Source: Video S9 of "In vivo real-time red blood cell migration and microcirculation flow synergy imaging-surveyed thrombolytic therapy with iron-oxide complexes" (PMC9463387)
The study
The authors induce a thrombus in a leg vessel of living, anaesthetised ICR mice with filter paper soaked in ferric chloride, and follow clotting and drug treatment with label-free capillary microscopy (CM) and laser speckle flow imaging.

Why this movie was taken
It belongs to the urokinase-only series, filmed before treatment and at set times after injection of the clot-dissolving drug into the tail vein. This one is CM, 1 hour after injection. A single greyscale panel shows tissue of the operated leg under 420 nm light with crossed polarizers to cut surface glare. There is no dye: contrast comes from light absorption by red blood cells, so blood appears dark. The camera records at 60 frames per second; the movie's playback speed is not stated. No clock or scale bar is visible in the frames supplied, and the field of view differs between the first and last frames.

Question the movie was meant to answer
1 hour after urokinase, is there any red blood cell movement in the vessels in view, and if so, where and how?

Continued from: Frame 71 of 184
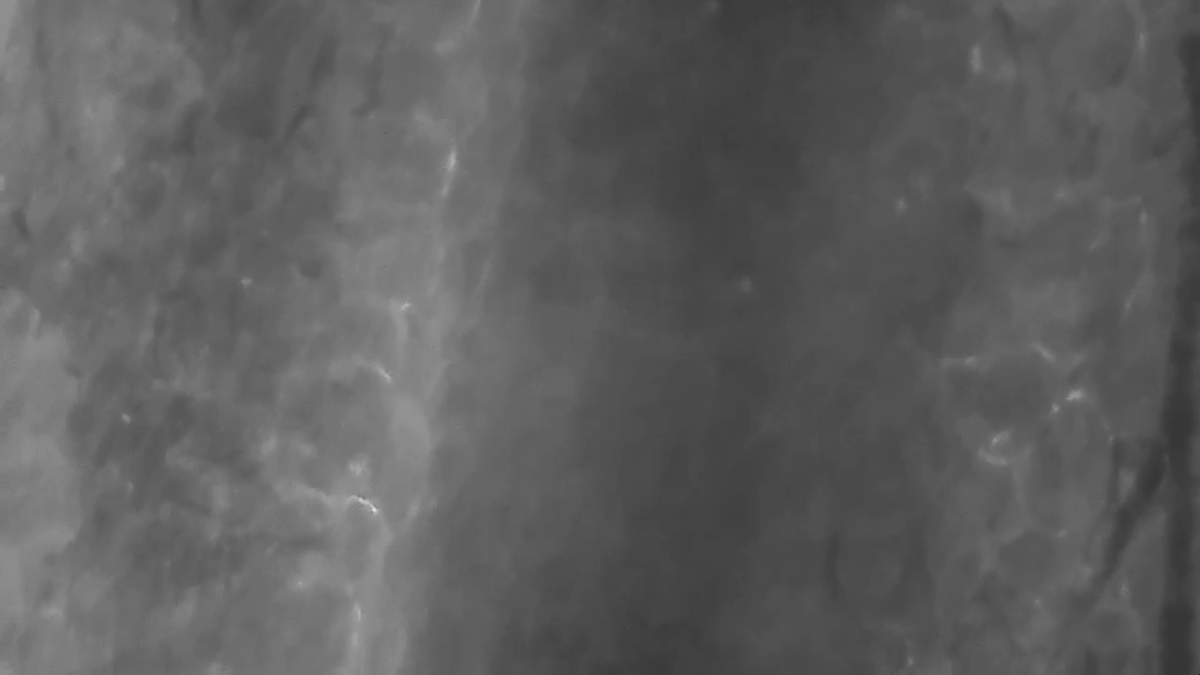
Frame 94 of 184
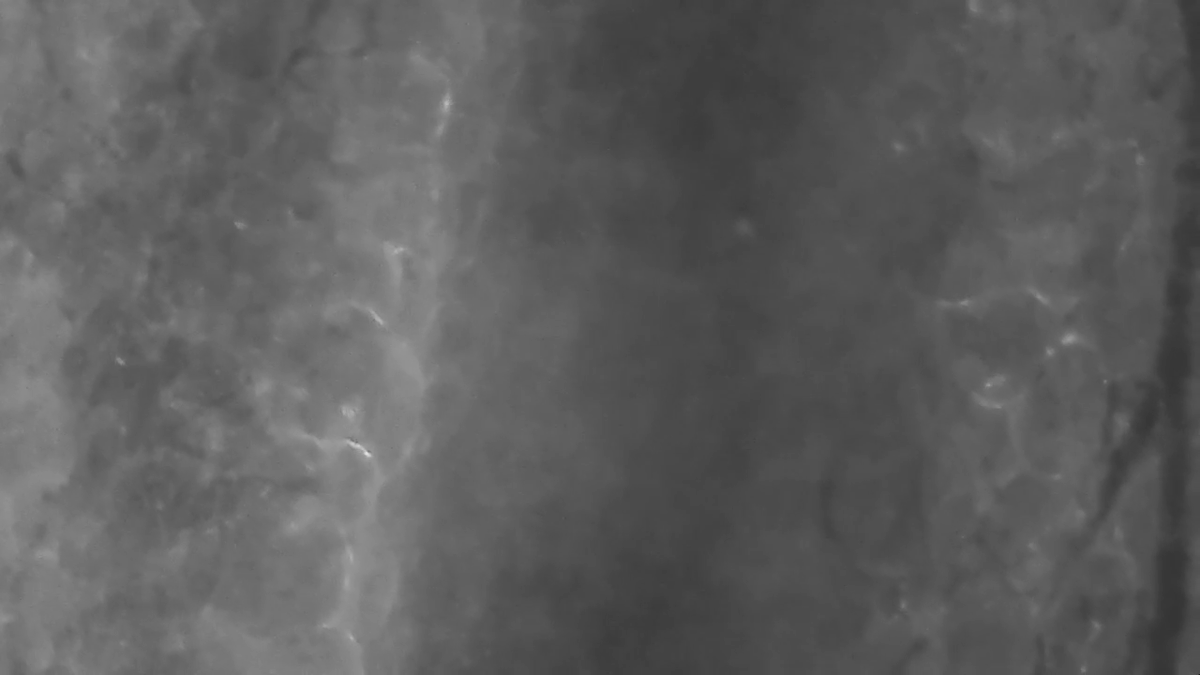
The leg's lengthwise travel dies away, giving the steadiest view of its vessels since the jerk, and still no red cell column visibly advances. The tissue moves quickly at first, then almost stops lengthwise, leaving only a slight sideways drift. In that calm, the oblique branch keeps its taper, side limb and pale gap between them. The curved vessel beside the fat cells and a faint dark strand in the pale tissue, probably a small vessel, also hold their shapes. Lack of visible movement without smear adds to the case for stalled blood in these vessels.

The well-defined vessel is less informative. Its abrupt edge has been carried to or beyond the border of the view, leaving a uniformly dark column whose flow would be hard to see. Rapid flow could also go unseen.

Urokinase has thus not visibly restored flow here so far, but these frames cannot tell residual clot from blood held still by a blockage elsewhere.

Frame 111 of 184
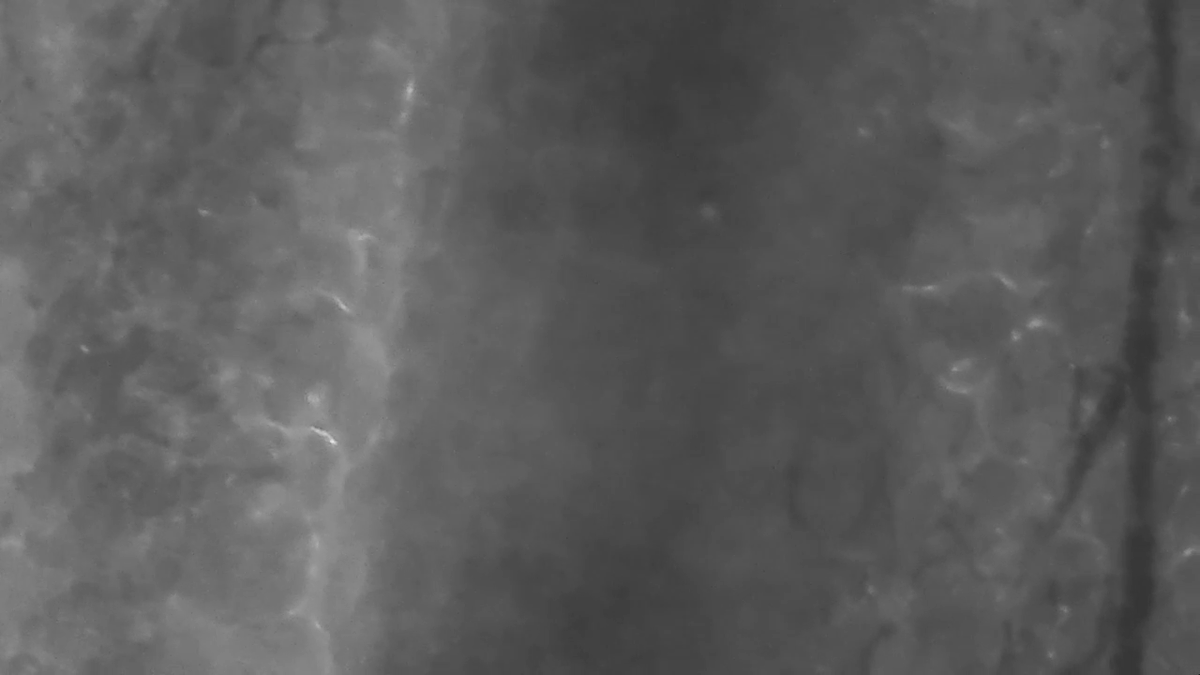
The leg creeps sideways as one piece, and the red cells still show no movement of their own. Probable fat cells beside the well-defined vessel and pale tissue on the opposite side shift by almost the same amount, mostly across the vessels, so travel along a lumen should be easier to separate here. None appears: the oblique branch keeps its taper, its side limb and its meeting point with the main vessel, and the faint strand in the pale tissue keeps its shape. This strengthens the reading of stalled blood, at least in these smaller vessels.

The drift is slow and nearly steady, with no reversal, so gradual settling or repositioning now fits better than a twitch or breath.

The well-defined vessel's full width comes into view, somewhat narrower above the branch than below. It is densely filled and no plasma gap passes, but an evenly packed column could still be flowing unseen, and its shape alone does not establish flow direction or whether it is an arteriole or venule.

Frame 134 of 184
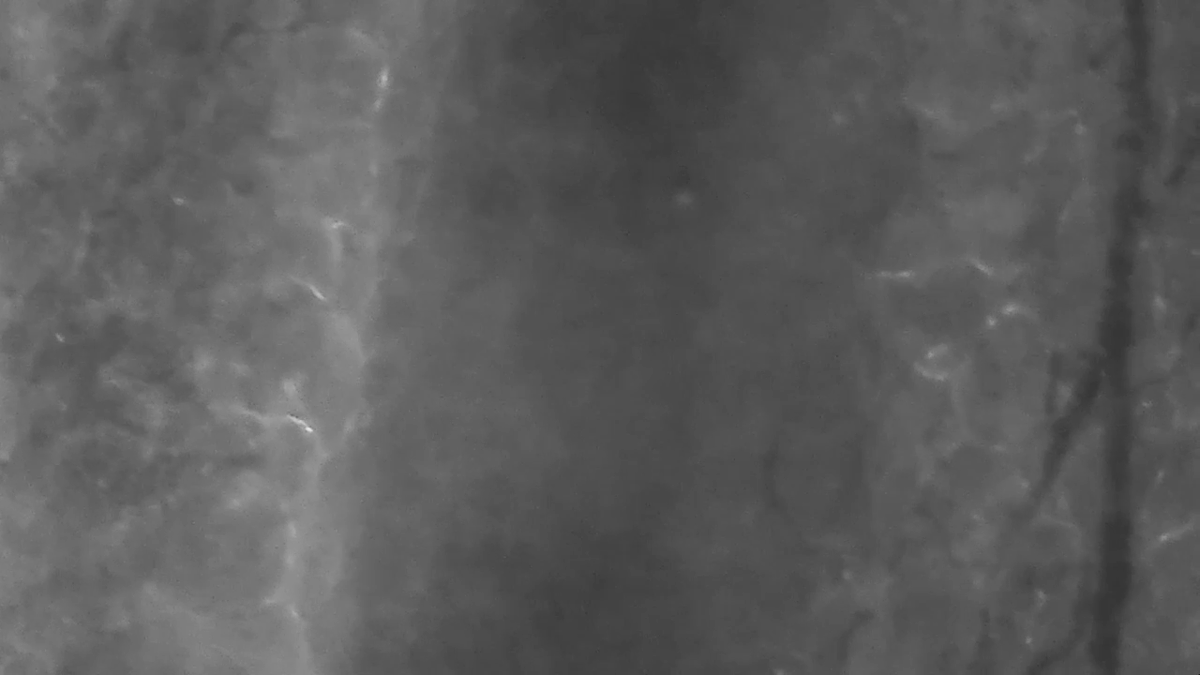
The red cells still show no movement of their own, and the well-defined vessel now offers a better test. My last description of it as evenly packed was too simple: just below the oblique branch, a somewhat paler stretch meets a darker column, and fainter light and dark bands lie along its length. While the leg is almost still early in the interval, all of these hold their places. When a diagonal drift sets in later, mostly sideways, they move by about the same amount as the bright fat-cell rims beside them. Blood carrying changes in red cell density should have shifted them along the lumen, so stalled blood is the better reading. They could instead be fixed changes in vessel depth, width or overlying tissue, which would say nothing about flow.

The oblique branch, its side limb and the pale gap between them also stay unchanged, as does the curved vessel. In another leg recorded before drug treatment in this study, small broken columns visibly changed over a similar number of frames, so the stillness here is not simply a limit of the method, at least for blood with gaps. The drift brings another short dark strand, probably a vessel, into view beyond the main one; its flow cannot yet be judged. The slow restart fits settling or handling.

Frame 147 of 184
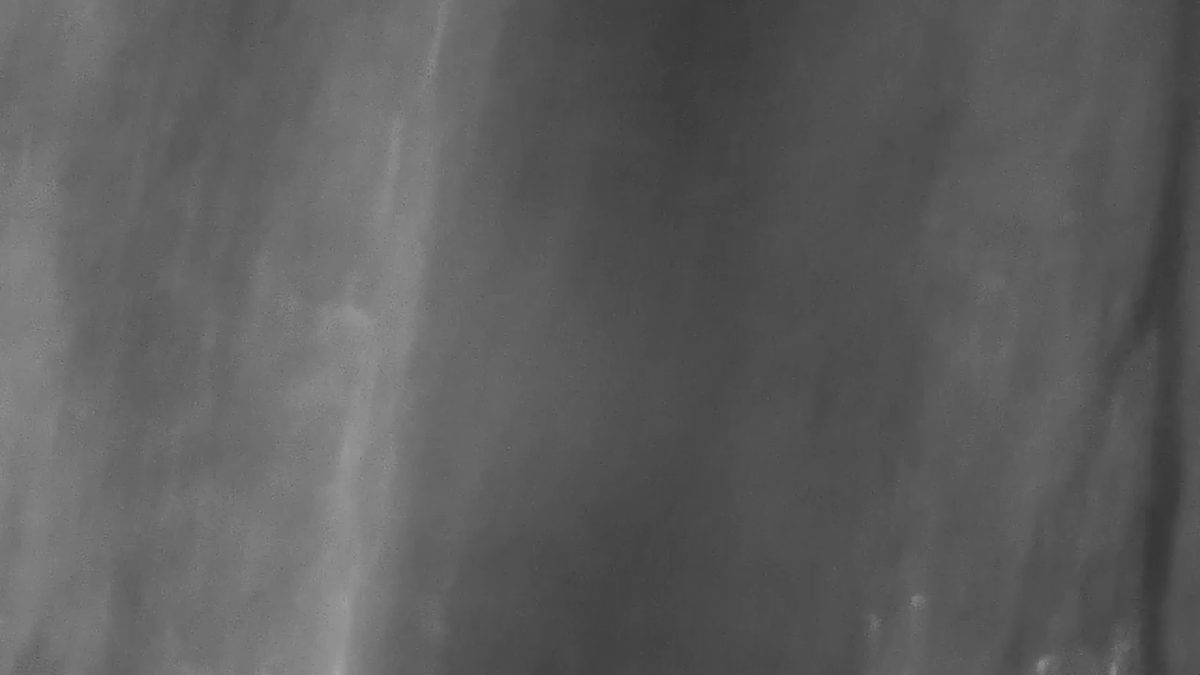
The red cells still show no movement of their own before the leg is jerked again. First the tissue hardly moves, then it drifts sideways, faster near the end and back against the earlier drift, with almost no lengthwise travel. Any slip along the well-defined vessel should therefore stand out, yet its paler-to-darker boundary stays level with the oblique branch and the neighbouring fat-cell rims, and the branch keeps its side limb. That again favours stalled blood, or a fixed feature of the vessel or overlying tissue; evenly packed flow remains untested.

The sudden jerk then runs mainly lengthwise, close to the vessel's axis. Its streaks are not blood flow, because the pale tissue on the opposite side smears the same way. The main vessel and branch stay dark, so neither has emptied, but their boundaries are lost in blur.

Settling cannot explain this reversal and jerk. The jerk resumes the earlier lengthwise travel in the same direction, so renewed scanning along the leg is likelier than a twitch. The short strand beyond the main vessel is carried toward the edge of view, its flow untested.

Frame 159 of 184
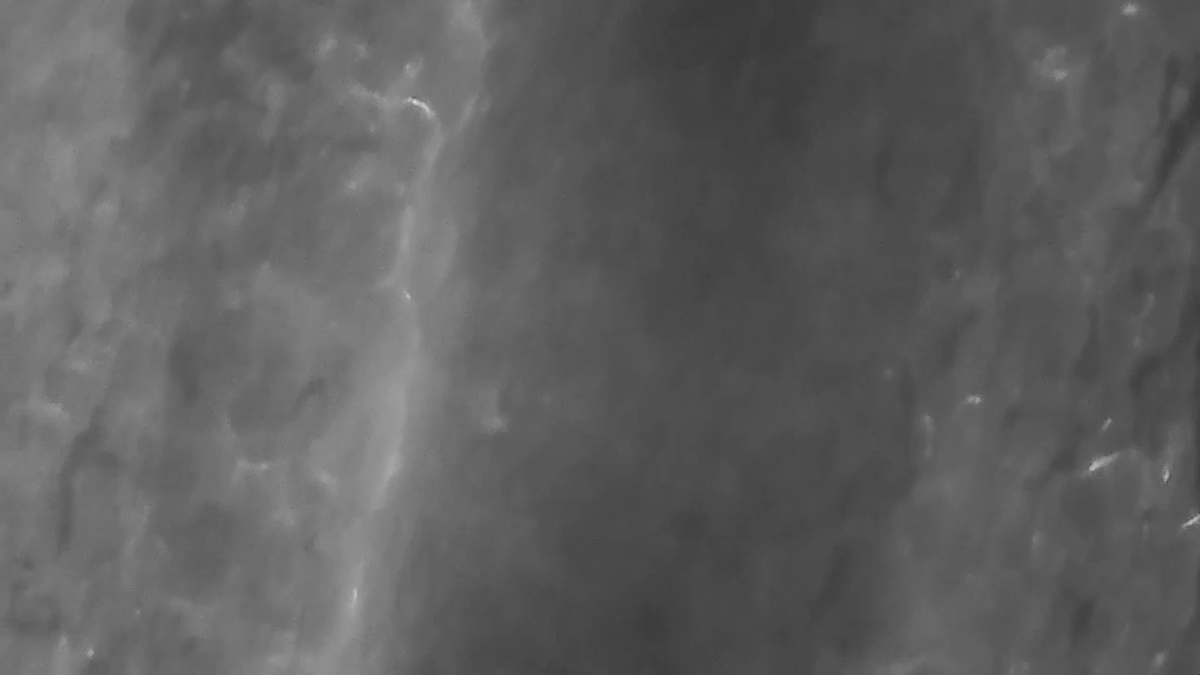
The leg is carried on lengthwise, fast at first, then slowly, then by one more large step, and still no red cells move on their own. Tissue on both sides of the broad dark band travels almost the same distance, mainly lengthwise with some sideways shift, so this is not flow. The stepwise travel in one direction fits continued scanning along the leg better than repeated twitches.

As the travel slows, the pale side becomes sharp again and its small vessels can be tested. A branching dark strand and a short curled segment keep their shape and spacing from nearby bright spots, as do the fine vessels among the probable fat cells. The test is weaker than it looks: after the large step, the apparent calm is mostly one image repeated, leaving only the last two steps, both in drift, as new evidence. This modestly favours stalled blood on both sides; slow creep could be missed, and even packing could hide flow.

The well-defined vessel has been carried almost entirely out of view, so its flow remains unresolved.

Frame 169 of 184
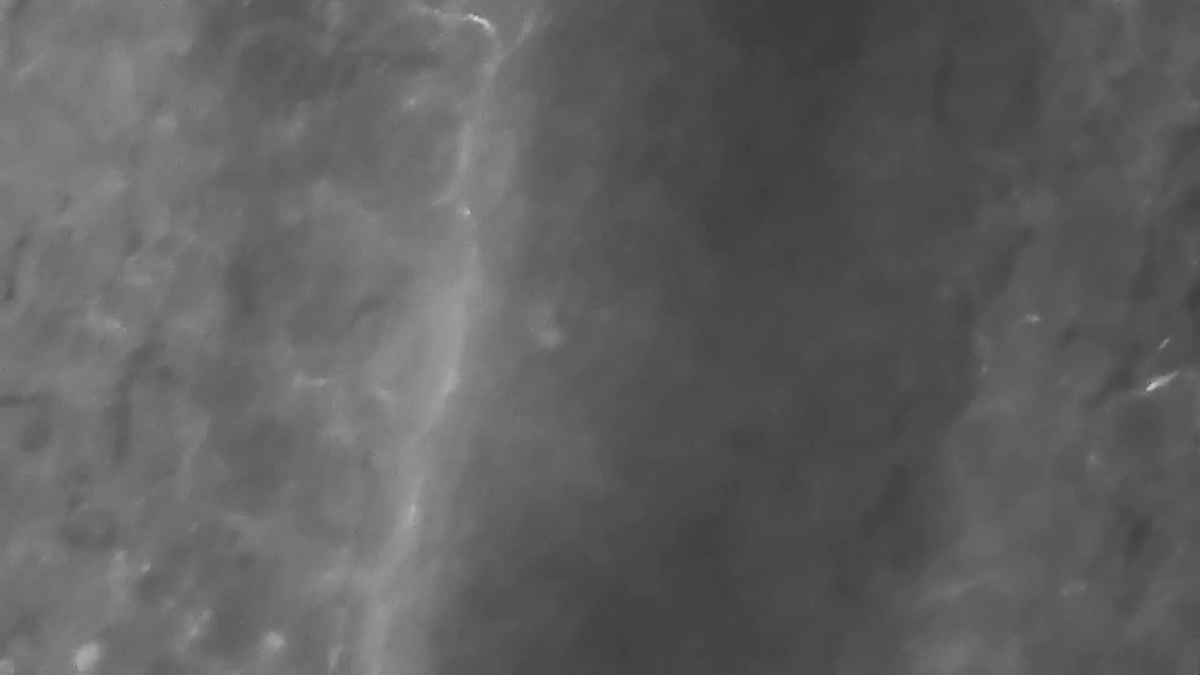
The red cells still show no movement of their own through a slow, sharply seen drift, after which the leg is jerked again. During the drift, the branching strand and the curled segment in the pale tissue keep their shape and spacing from nearby bright spots, as does a dark strand near the fat cells. This gives these small vessels a better test than they have had so far and again favours stalled blood in them, though evenly packed flow is untested. The jerk then carries both sides of the broad band almost equally, mainly lengthwise with some sideways shift, before slowing. It follows the earlier direction of travel and so fits continued scanning along the leg, though a twitch is possible.

The curled segment becomes fainter after the jerk, but neighbouring detail softens too, so lost focus or residual smear is likelier than red cells draining.

The main vessel and oblique branch have left view, so their flow can no longer be tested. The shift exposes short dark segments, probably capillaries, farther into the pale tissue; these have not yet been seen at rest.

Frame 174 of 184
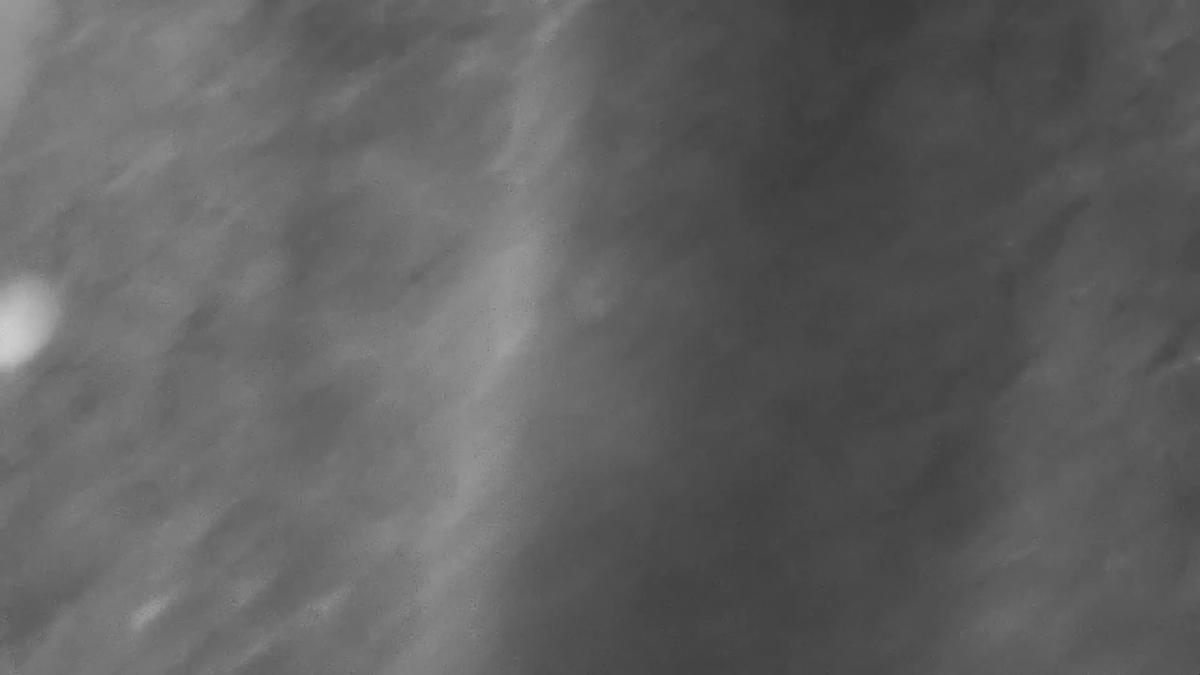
The red cells in the outer capillaries of the pale tissue get their first clear test and show no movement of their own. While the leg drifts obliquely, these short dark segments keep their shape and their spacing from the longer upright strand and nearby bright spots. Moving cell-plasma gaps should have altered that pattern, so stalled blood is favoured here too, but so brief a view could miss slow creep, and even packing could still hide flow.

The curled segment stays visible throughout the drift, which supports softened detail rather than drainage of its red cells.

Faster travel then smears tissue on both sides of the broad band obliquely. The smear runs close to the curled segment's axis but crosses the upright strand and extends outside the vessels, so it is bulk motion, probably from moving the leg or stage. The bright oval carried in from the edge is not blood, which would absorb this light; it may be surface fluid or a bubble.

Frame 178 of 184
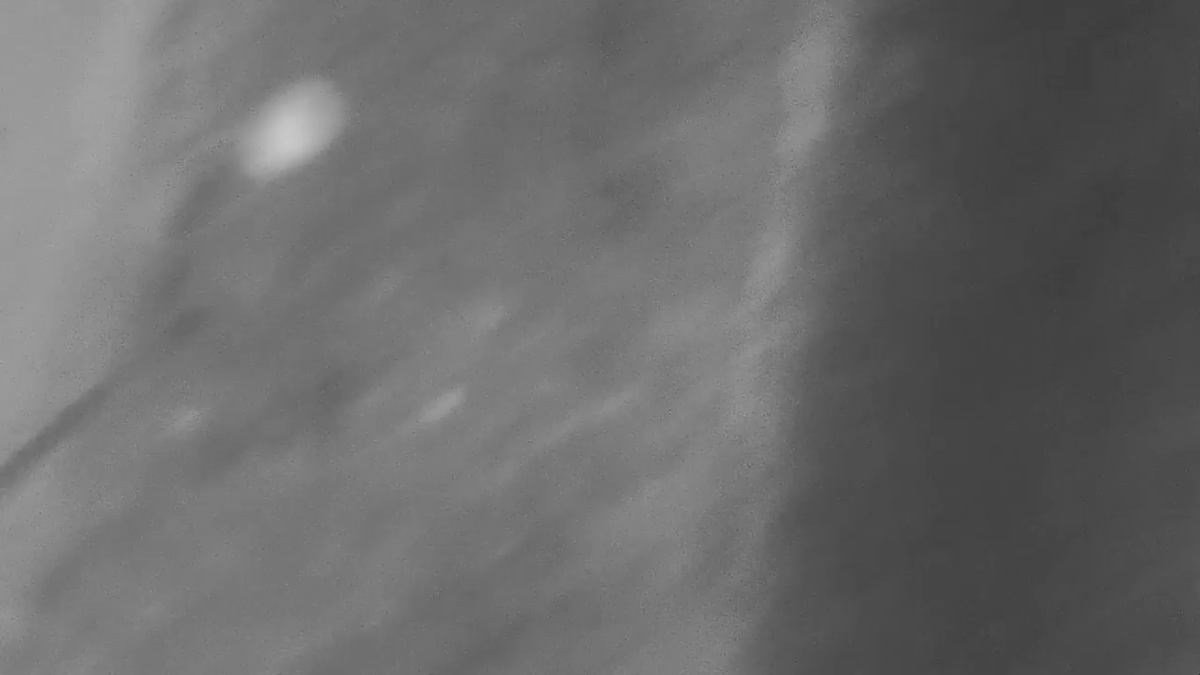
The leg is carried obliquely as one nearly rigid piece, so this interval offers no evidence of red cell flow. It holds only one new moment: a single smeared image is repeated, and the tissue then appears displaced by about a quarter of the view's width and a third of its height at once, so part of the travel went unrecorded. The pale tissue's bright spots and its border with the broad dark band shift by nearly the same distance in the same direction, with no clear sign of local contraction, which fits repositioning of the leg or stage. The oblique smear blurs the small vessels, so loss of their dark segments cannot be read as red cells draining or starting to move.

The bright oval travels almost as far as the tissue, so it probably rests on the surface rather than floating freely.

The shift exposes a smoother, paler zone, with a narrow dark line along part of its border. This line could be a blood-filled vessel, but a tissue fold or edge shadow would look similar. It runs nearly parallel to the smear, so any flow inside would be especially hard to separate from bulk motion.

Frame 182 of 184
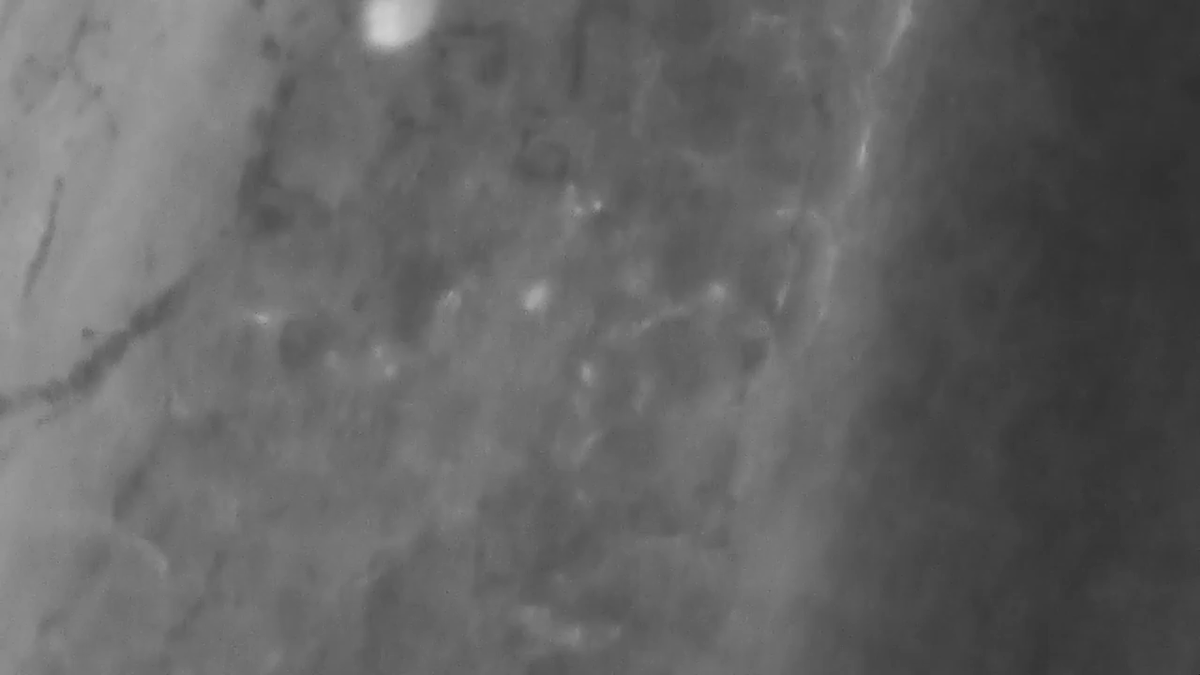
Red cells fill a newly revealed vessel but show no clear movement of their own as the leg slows. Two large oblique shifts give way to a small, mainly lengthwise drift, and the narrow line I left open as a fold or shadow resolves into an irregular, tapering, probably blood-filled vessel crossing the pale zone. The remaining drift runs at an angle to it, so slip along the lumen should be easier to recognise. Its thickenings, the small dark spot beside it and the angular dark clump at the tissue border instead keep nearly the same spacing from the bright spots. This favours stalled blood, but the calm is very short and sharpening detail could mask slow creep.

The uneven, beaded outline could reflect clumped red cells or variation in depth or lumen width, and does not itself identify clot. Fine strands also appear in the pale zone, probably capillaries, emerging as blur fades rather than filling with blood. No restored flow is visible here one hour after urokinase.

